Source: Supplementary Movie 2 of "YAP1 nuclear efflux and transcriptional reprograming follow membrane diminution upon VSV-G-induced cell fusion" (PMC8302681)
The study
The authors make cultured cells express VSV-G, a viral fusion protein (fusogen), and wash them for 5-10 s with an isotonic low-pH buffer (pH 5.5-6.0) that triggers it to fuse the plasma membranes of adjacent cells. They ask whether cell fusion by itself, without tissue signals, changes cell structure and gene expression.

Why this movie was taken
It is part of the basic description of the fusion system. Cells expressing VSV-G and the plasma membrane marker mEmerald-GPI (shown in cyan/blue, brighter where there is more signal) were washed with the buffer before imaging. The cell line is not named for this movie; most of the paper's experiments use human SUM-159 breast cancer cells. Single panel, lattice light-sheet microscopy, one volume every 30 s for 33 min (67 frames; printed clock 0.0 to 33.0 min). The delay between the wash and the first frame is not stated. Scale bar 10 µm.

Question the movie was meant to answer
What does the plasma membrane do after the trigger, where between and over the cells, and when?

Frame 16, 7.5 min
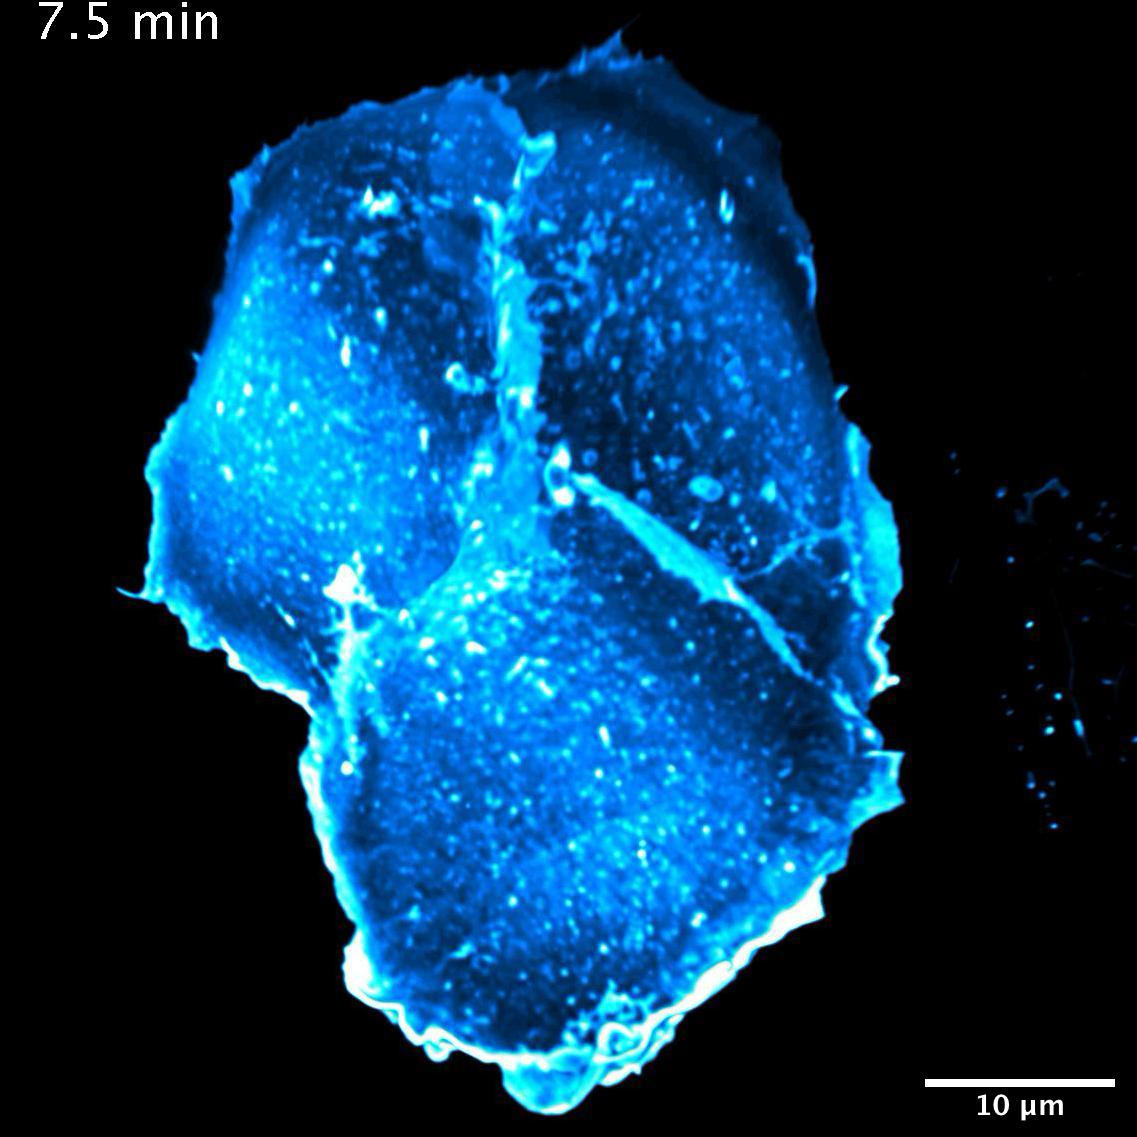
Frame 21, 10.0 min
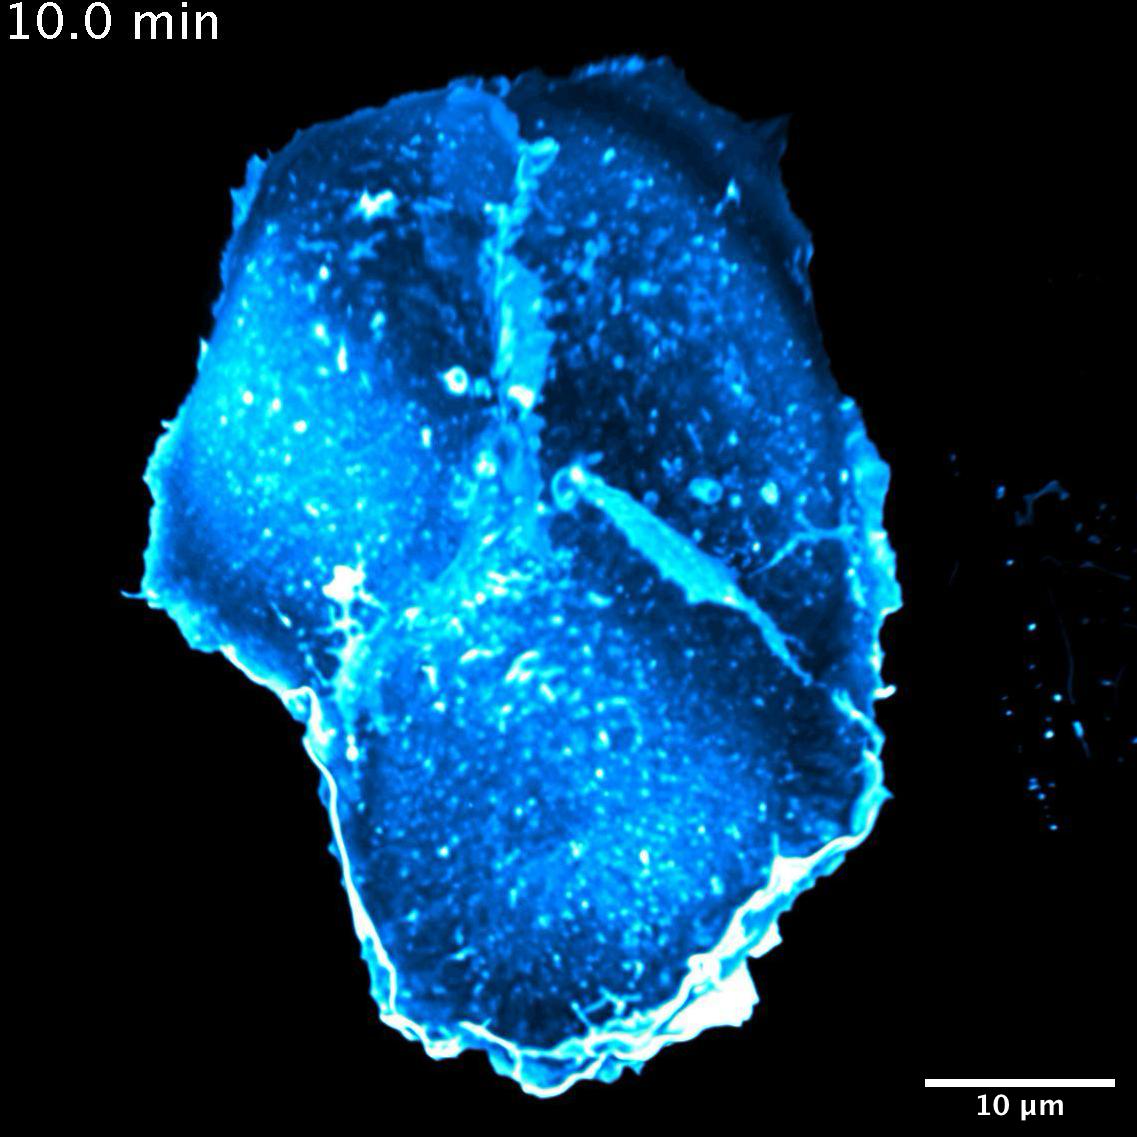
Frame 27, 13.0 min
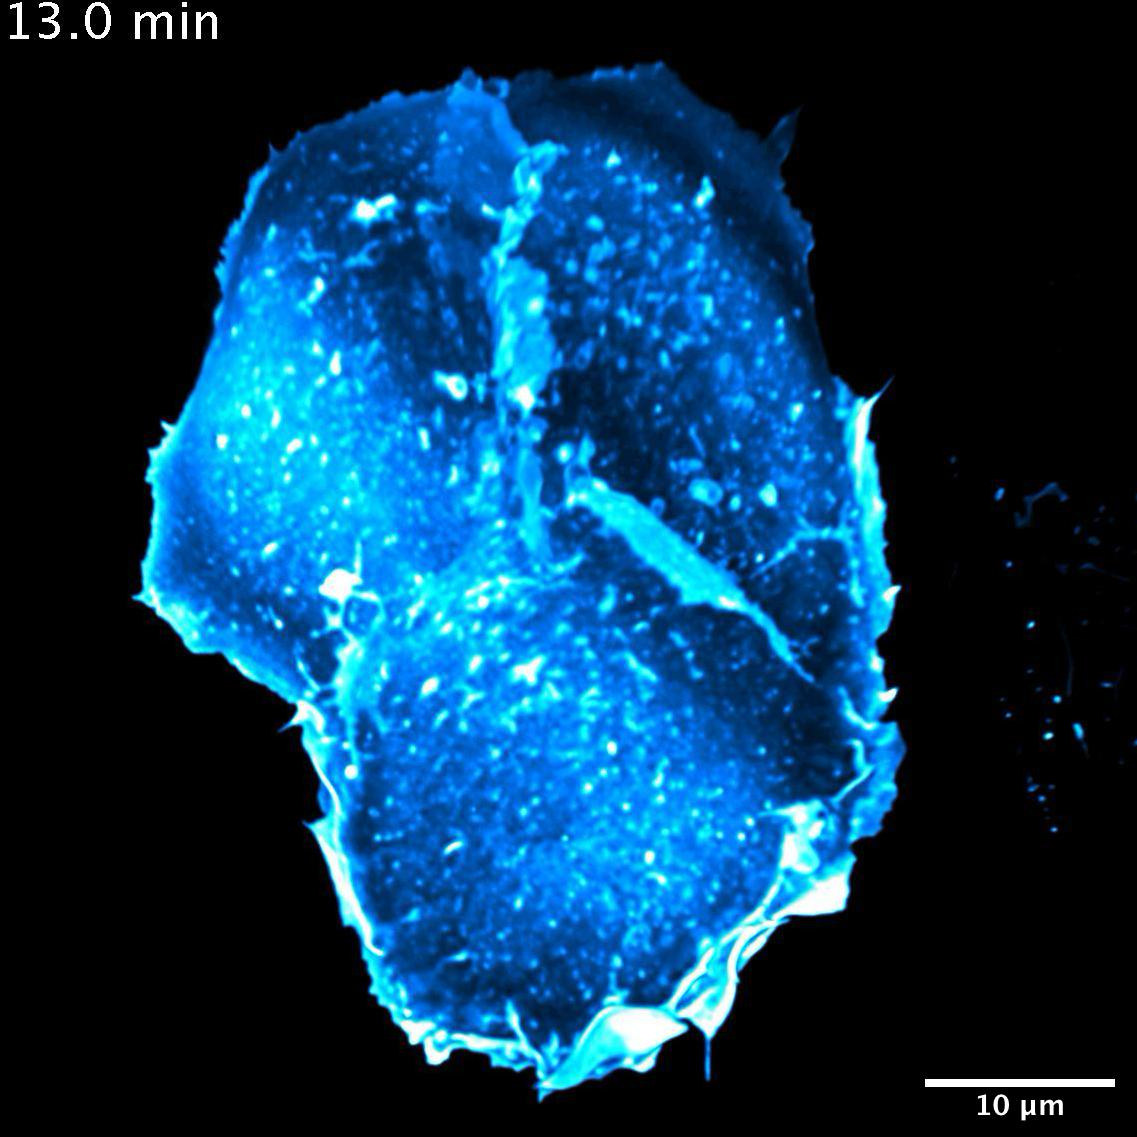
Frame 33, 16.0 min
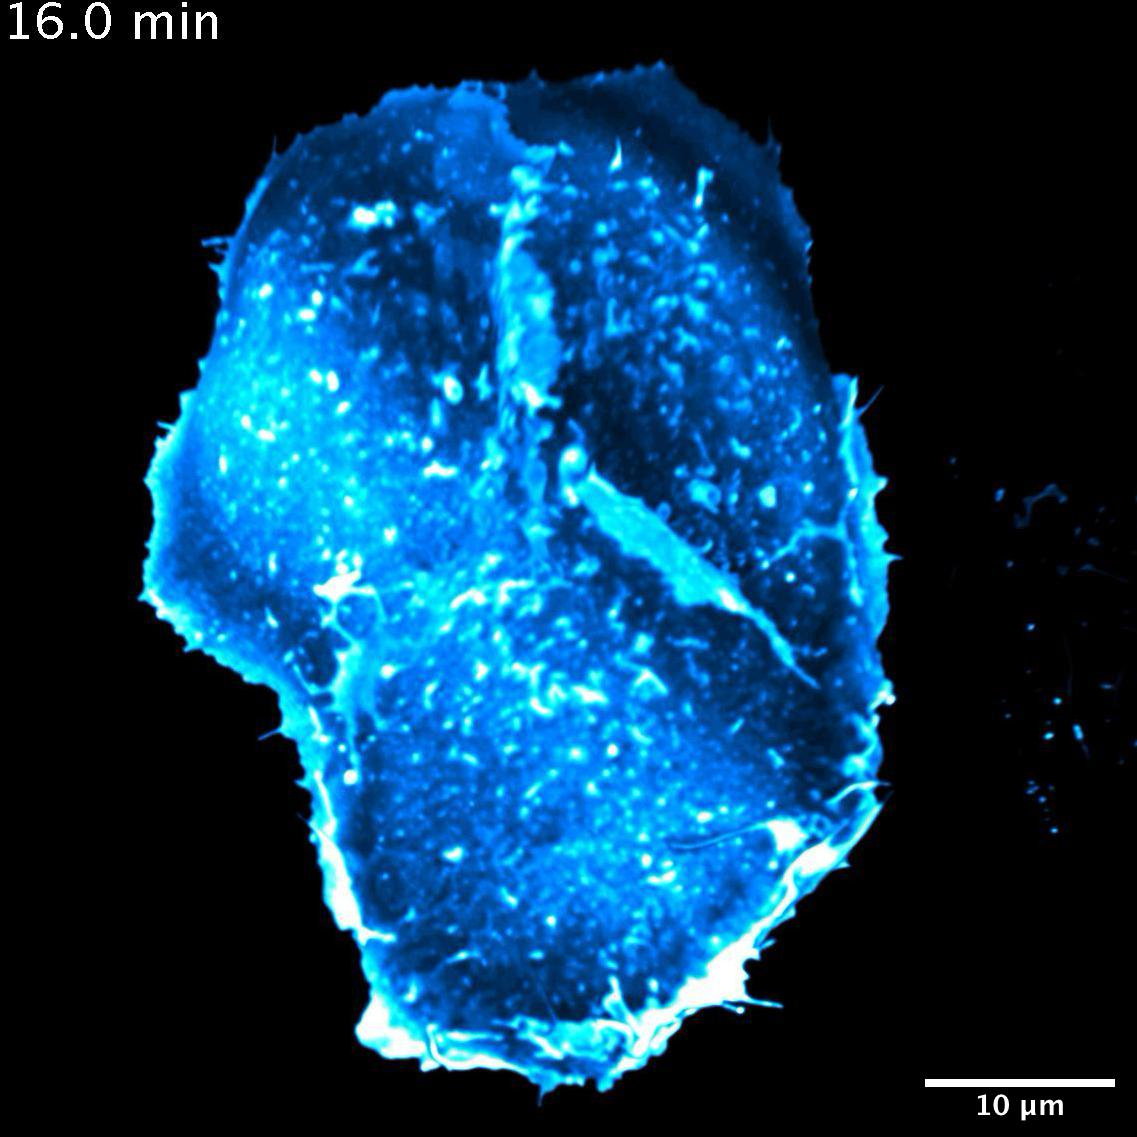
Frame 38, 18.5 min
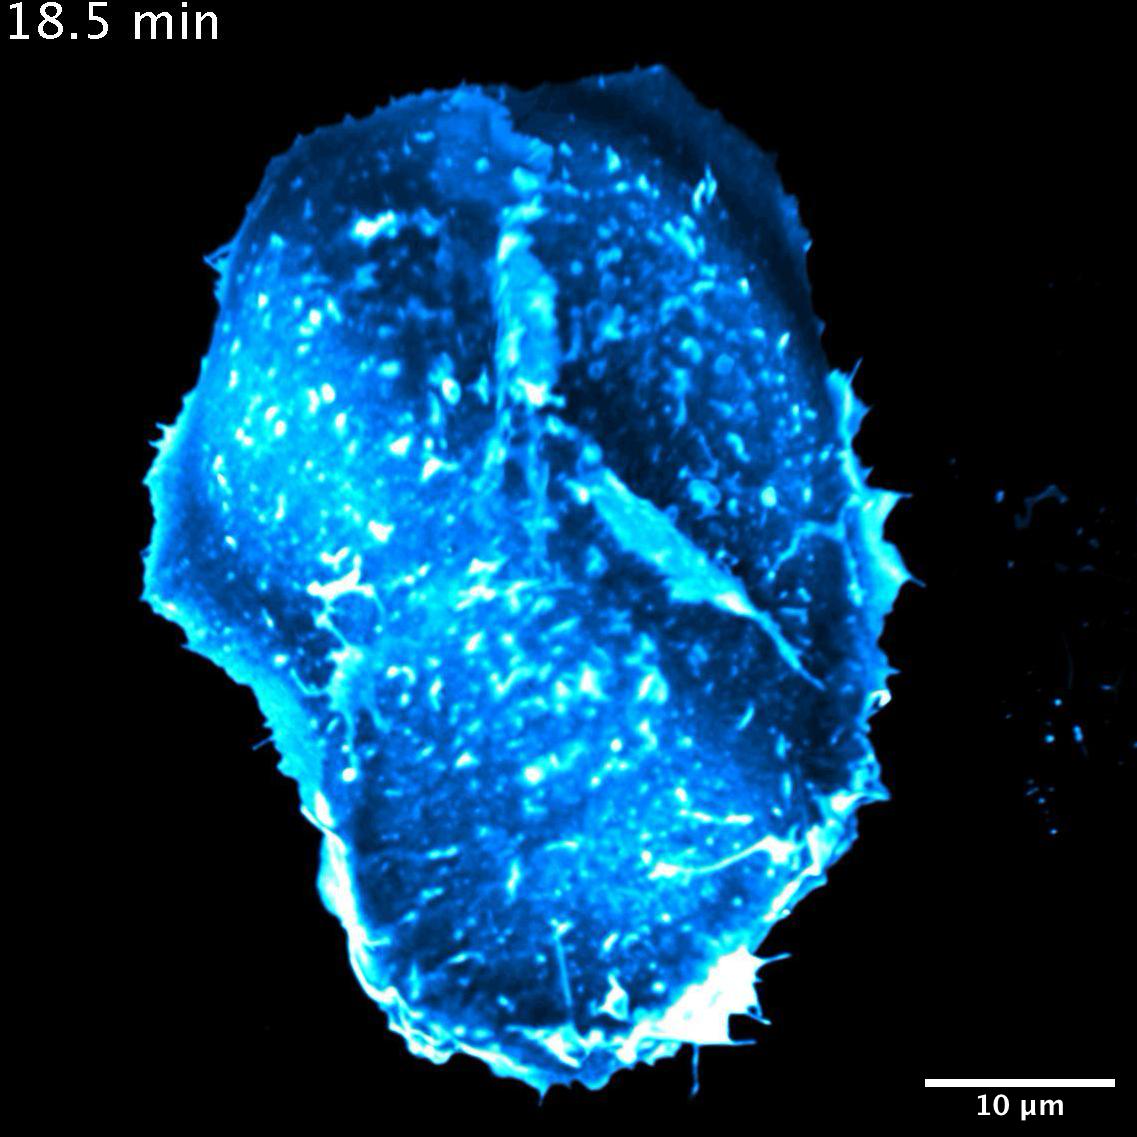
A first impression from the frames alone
Membrane folds spread as a front away from the first contact to open. Seen: short ridges first cluster beside the left-lower boundary at about 6.5-7.5 min, extend over the cell's upper third by 11-13 min and its middle by 16-18 min, and are prominent near the free tip by about 26-28 min. The notes report growth on all cells but do not test for an ordered front. The immobile membrane deposits on the glass dim over the same time, so rising signal in the ridges is unlikely to be only display drift. Inference: surplus membrane released at the opening, a fall in tension, or a signal mixed in from the neighbour could spread from the contact. An effect of acid or light alone should have no reason to start there.

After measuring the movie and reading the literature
Folds start beside one contact; no front shown
After fusion is triggered, small membrane folds appear on all three cells; on one of them (the lower cell) some appear minutes early within about 8 µm of one opening contact, but beyond that zone no wave moving away from the contact could be shown.

No control decides the cause here: no acid-washed unfused cells, no isolated cells, and no tension or actin signal in these cells. The evidence is one event with three cells.

When cells fuse, the partition between them is lost and the joint cell may carry slack membrane. The first reader saw folds starting beside the left-lower contact and spreading across the lower cell as a front.

The folds are real. Side views of the same cells show projections growing from the upper membrane, and cell brightness is fairly stable.

An early start beside the contact is supported on one of three cells. On the lower cell, between 7.5 and 12.5 min, fold area rose 6.3% within 2-5 µm of the contact and 2.1% at 5-8 µm, against 0.2-1.1% further away. It held in five of five detector settings, but only 13 of 24 nearby tiles carry it. The partition is opening at about that time. On the left cell, across the same contact, a nearby excess appears only at 12.5-15 min, and in two of five settings. On the upper right cell, areas near its contacts later folded less than far ones.

A continuous front is not shown. Beyond 6 µm, onset on the lower cell does not depend on distance from this contact: slope 0.0 min per µm, interval -0.31 to 0.5. One common onset fits as well as a front (R2 0.417 for both). The section and the one independent membrane movie show no outward order.

Some measurements lean the other way. Band times broadly increase with distance, a looser test correlated with distance, and the slope from the lower cell's other contact, 0.4 with interval 0.1 to 0.7, excludes zero, although the fit barely improves. Injected fronts were recovered on average but with wide scatter. A slow or weak front, or one from another contact, therefore remains possible.

My reading is an early patch beside one contact on one cell, then a broad rise on the group at about 14-18 min. That timing is seen; surplus membrane, tension, actin, acid or light are untested as causes.

The paper reports ruffling and projections 3-5 min after triggering and speculates about excess membrane and low tension at the interface, without mapping where folds begin. Its actin figure shows filopodia away from the interface too. The nearest outside work shows compressed membrane folding locally and recruiting actin. What is left as new is a small spatial detail in one cell, and interest is low.

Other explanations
1. A slow or weak front from the left-lower contact. For: near-contact start on the lower cell, a later near excess on the left cell (2 of 5 settings), broadly rising band times. Against: no R2 gain, slope 0.0 beyond 6 and 10 µm, no order in section or in Movie 6. Limited power. About 20%.
2. Ordering set by the upper right-lower contact or by both contacts. For: slope 0.4 (0.1-0.7) from that contact and a near excess there at 17.5-20 min. Against: R2 gain only 0.011, no early near excess. About 10%.
3. The early patch is border activity or chance: bright overlapping lamella and spots lie there from frame 1, few tiles carry it. Against: new elongated ridges appear at frames 13-18, and the cluster test is extreme in all settings. About 25%; compatible with the best description.
4. Acid or light as cause of the broad rise. For: all cells fold within minutes of one another. No control movie; the paper's flat non-fused AP-2 trace (Fig. 4g) is another readout. About 25%, not excluded; also compatible with the timing description.
5. Scaling or focus as sole cause: under 5%.

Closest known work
PMC8302681 (opened, source): same movie, projections after fusion, excess membrane/low tension idea at the interface. Left as new: only that, on one cell, some folds begin near one contact first.
PMC10569792 (opened): nearest outside paper; compression after stretch makes 100 nm membrane evaginations with local Rac1/Arp2/3 actin bursts, and it cites tension dissipating within 5 µm. Same: slack membrane folds locally. Differs: no fusion, folds resorbed within tens of seconds.
PMC12657936 (opened): tension gradients persist in adherent cells, and reviews fast-propagation reports. No fusion, no folds.
PMC8042924 (not opened, abstract): Rac1-driven dorsal ruffles by light sheet; no fusion.
Searches for folds or fronts after cell fusion gave nothing closer.

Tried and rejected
Locally normalised ridge map inflated dark areas. Simple curvature threshold counted puncta and tip ruffles, so the far tip (20-26 µm) rose by 3-9 min; replaced by elongated objects at least 3 µm from the edge. Per-tile step onset was threshold-dependent. Two-zone fits: near onset jumped between 7.5 and 21 min with the cut, so no sharp zone is claimed. First Movie 3 banding used a wrong junction position, redone. Assigning the section's halves to cells by brightness was inconclusive. My first statement that the left cell has no near-contact excess was narrowed to 7.5-12.5 min, and the lower cell's slope from its other contact, first left out, is now reported.

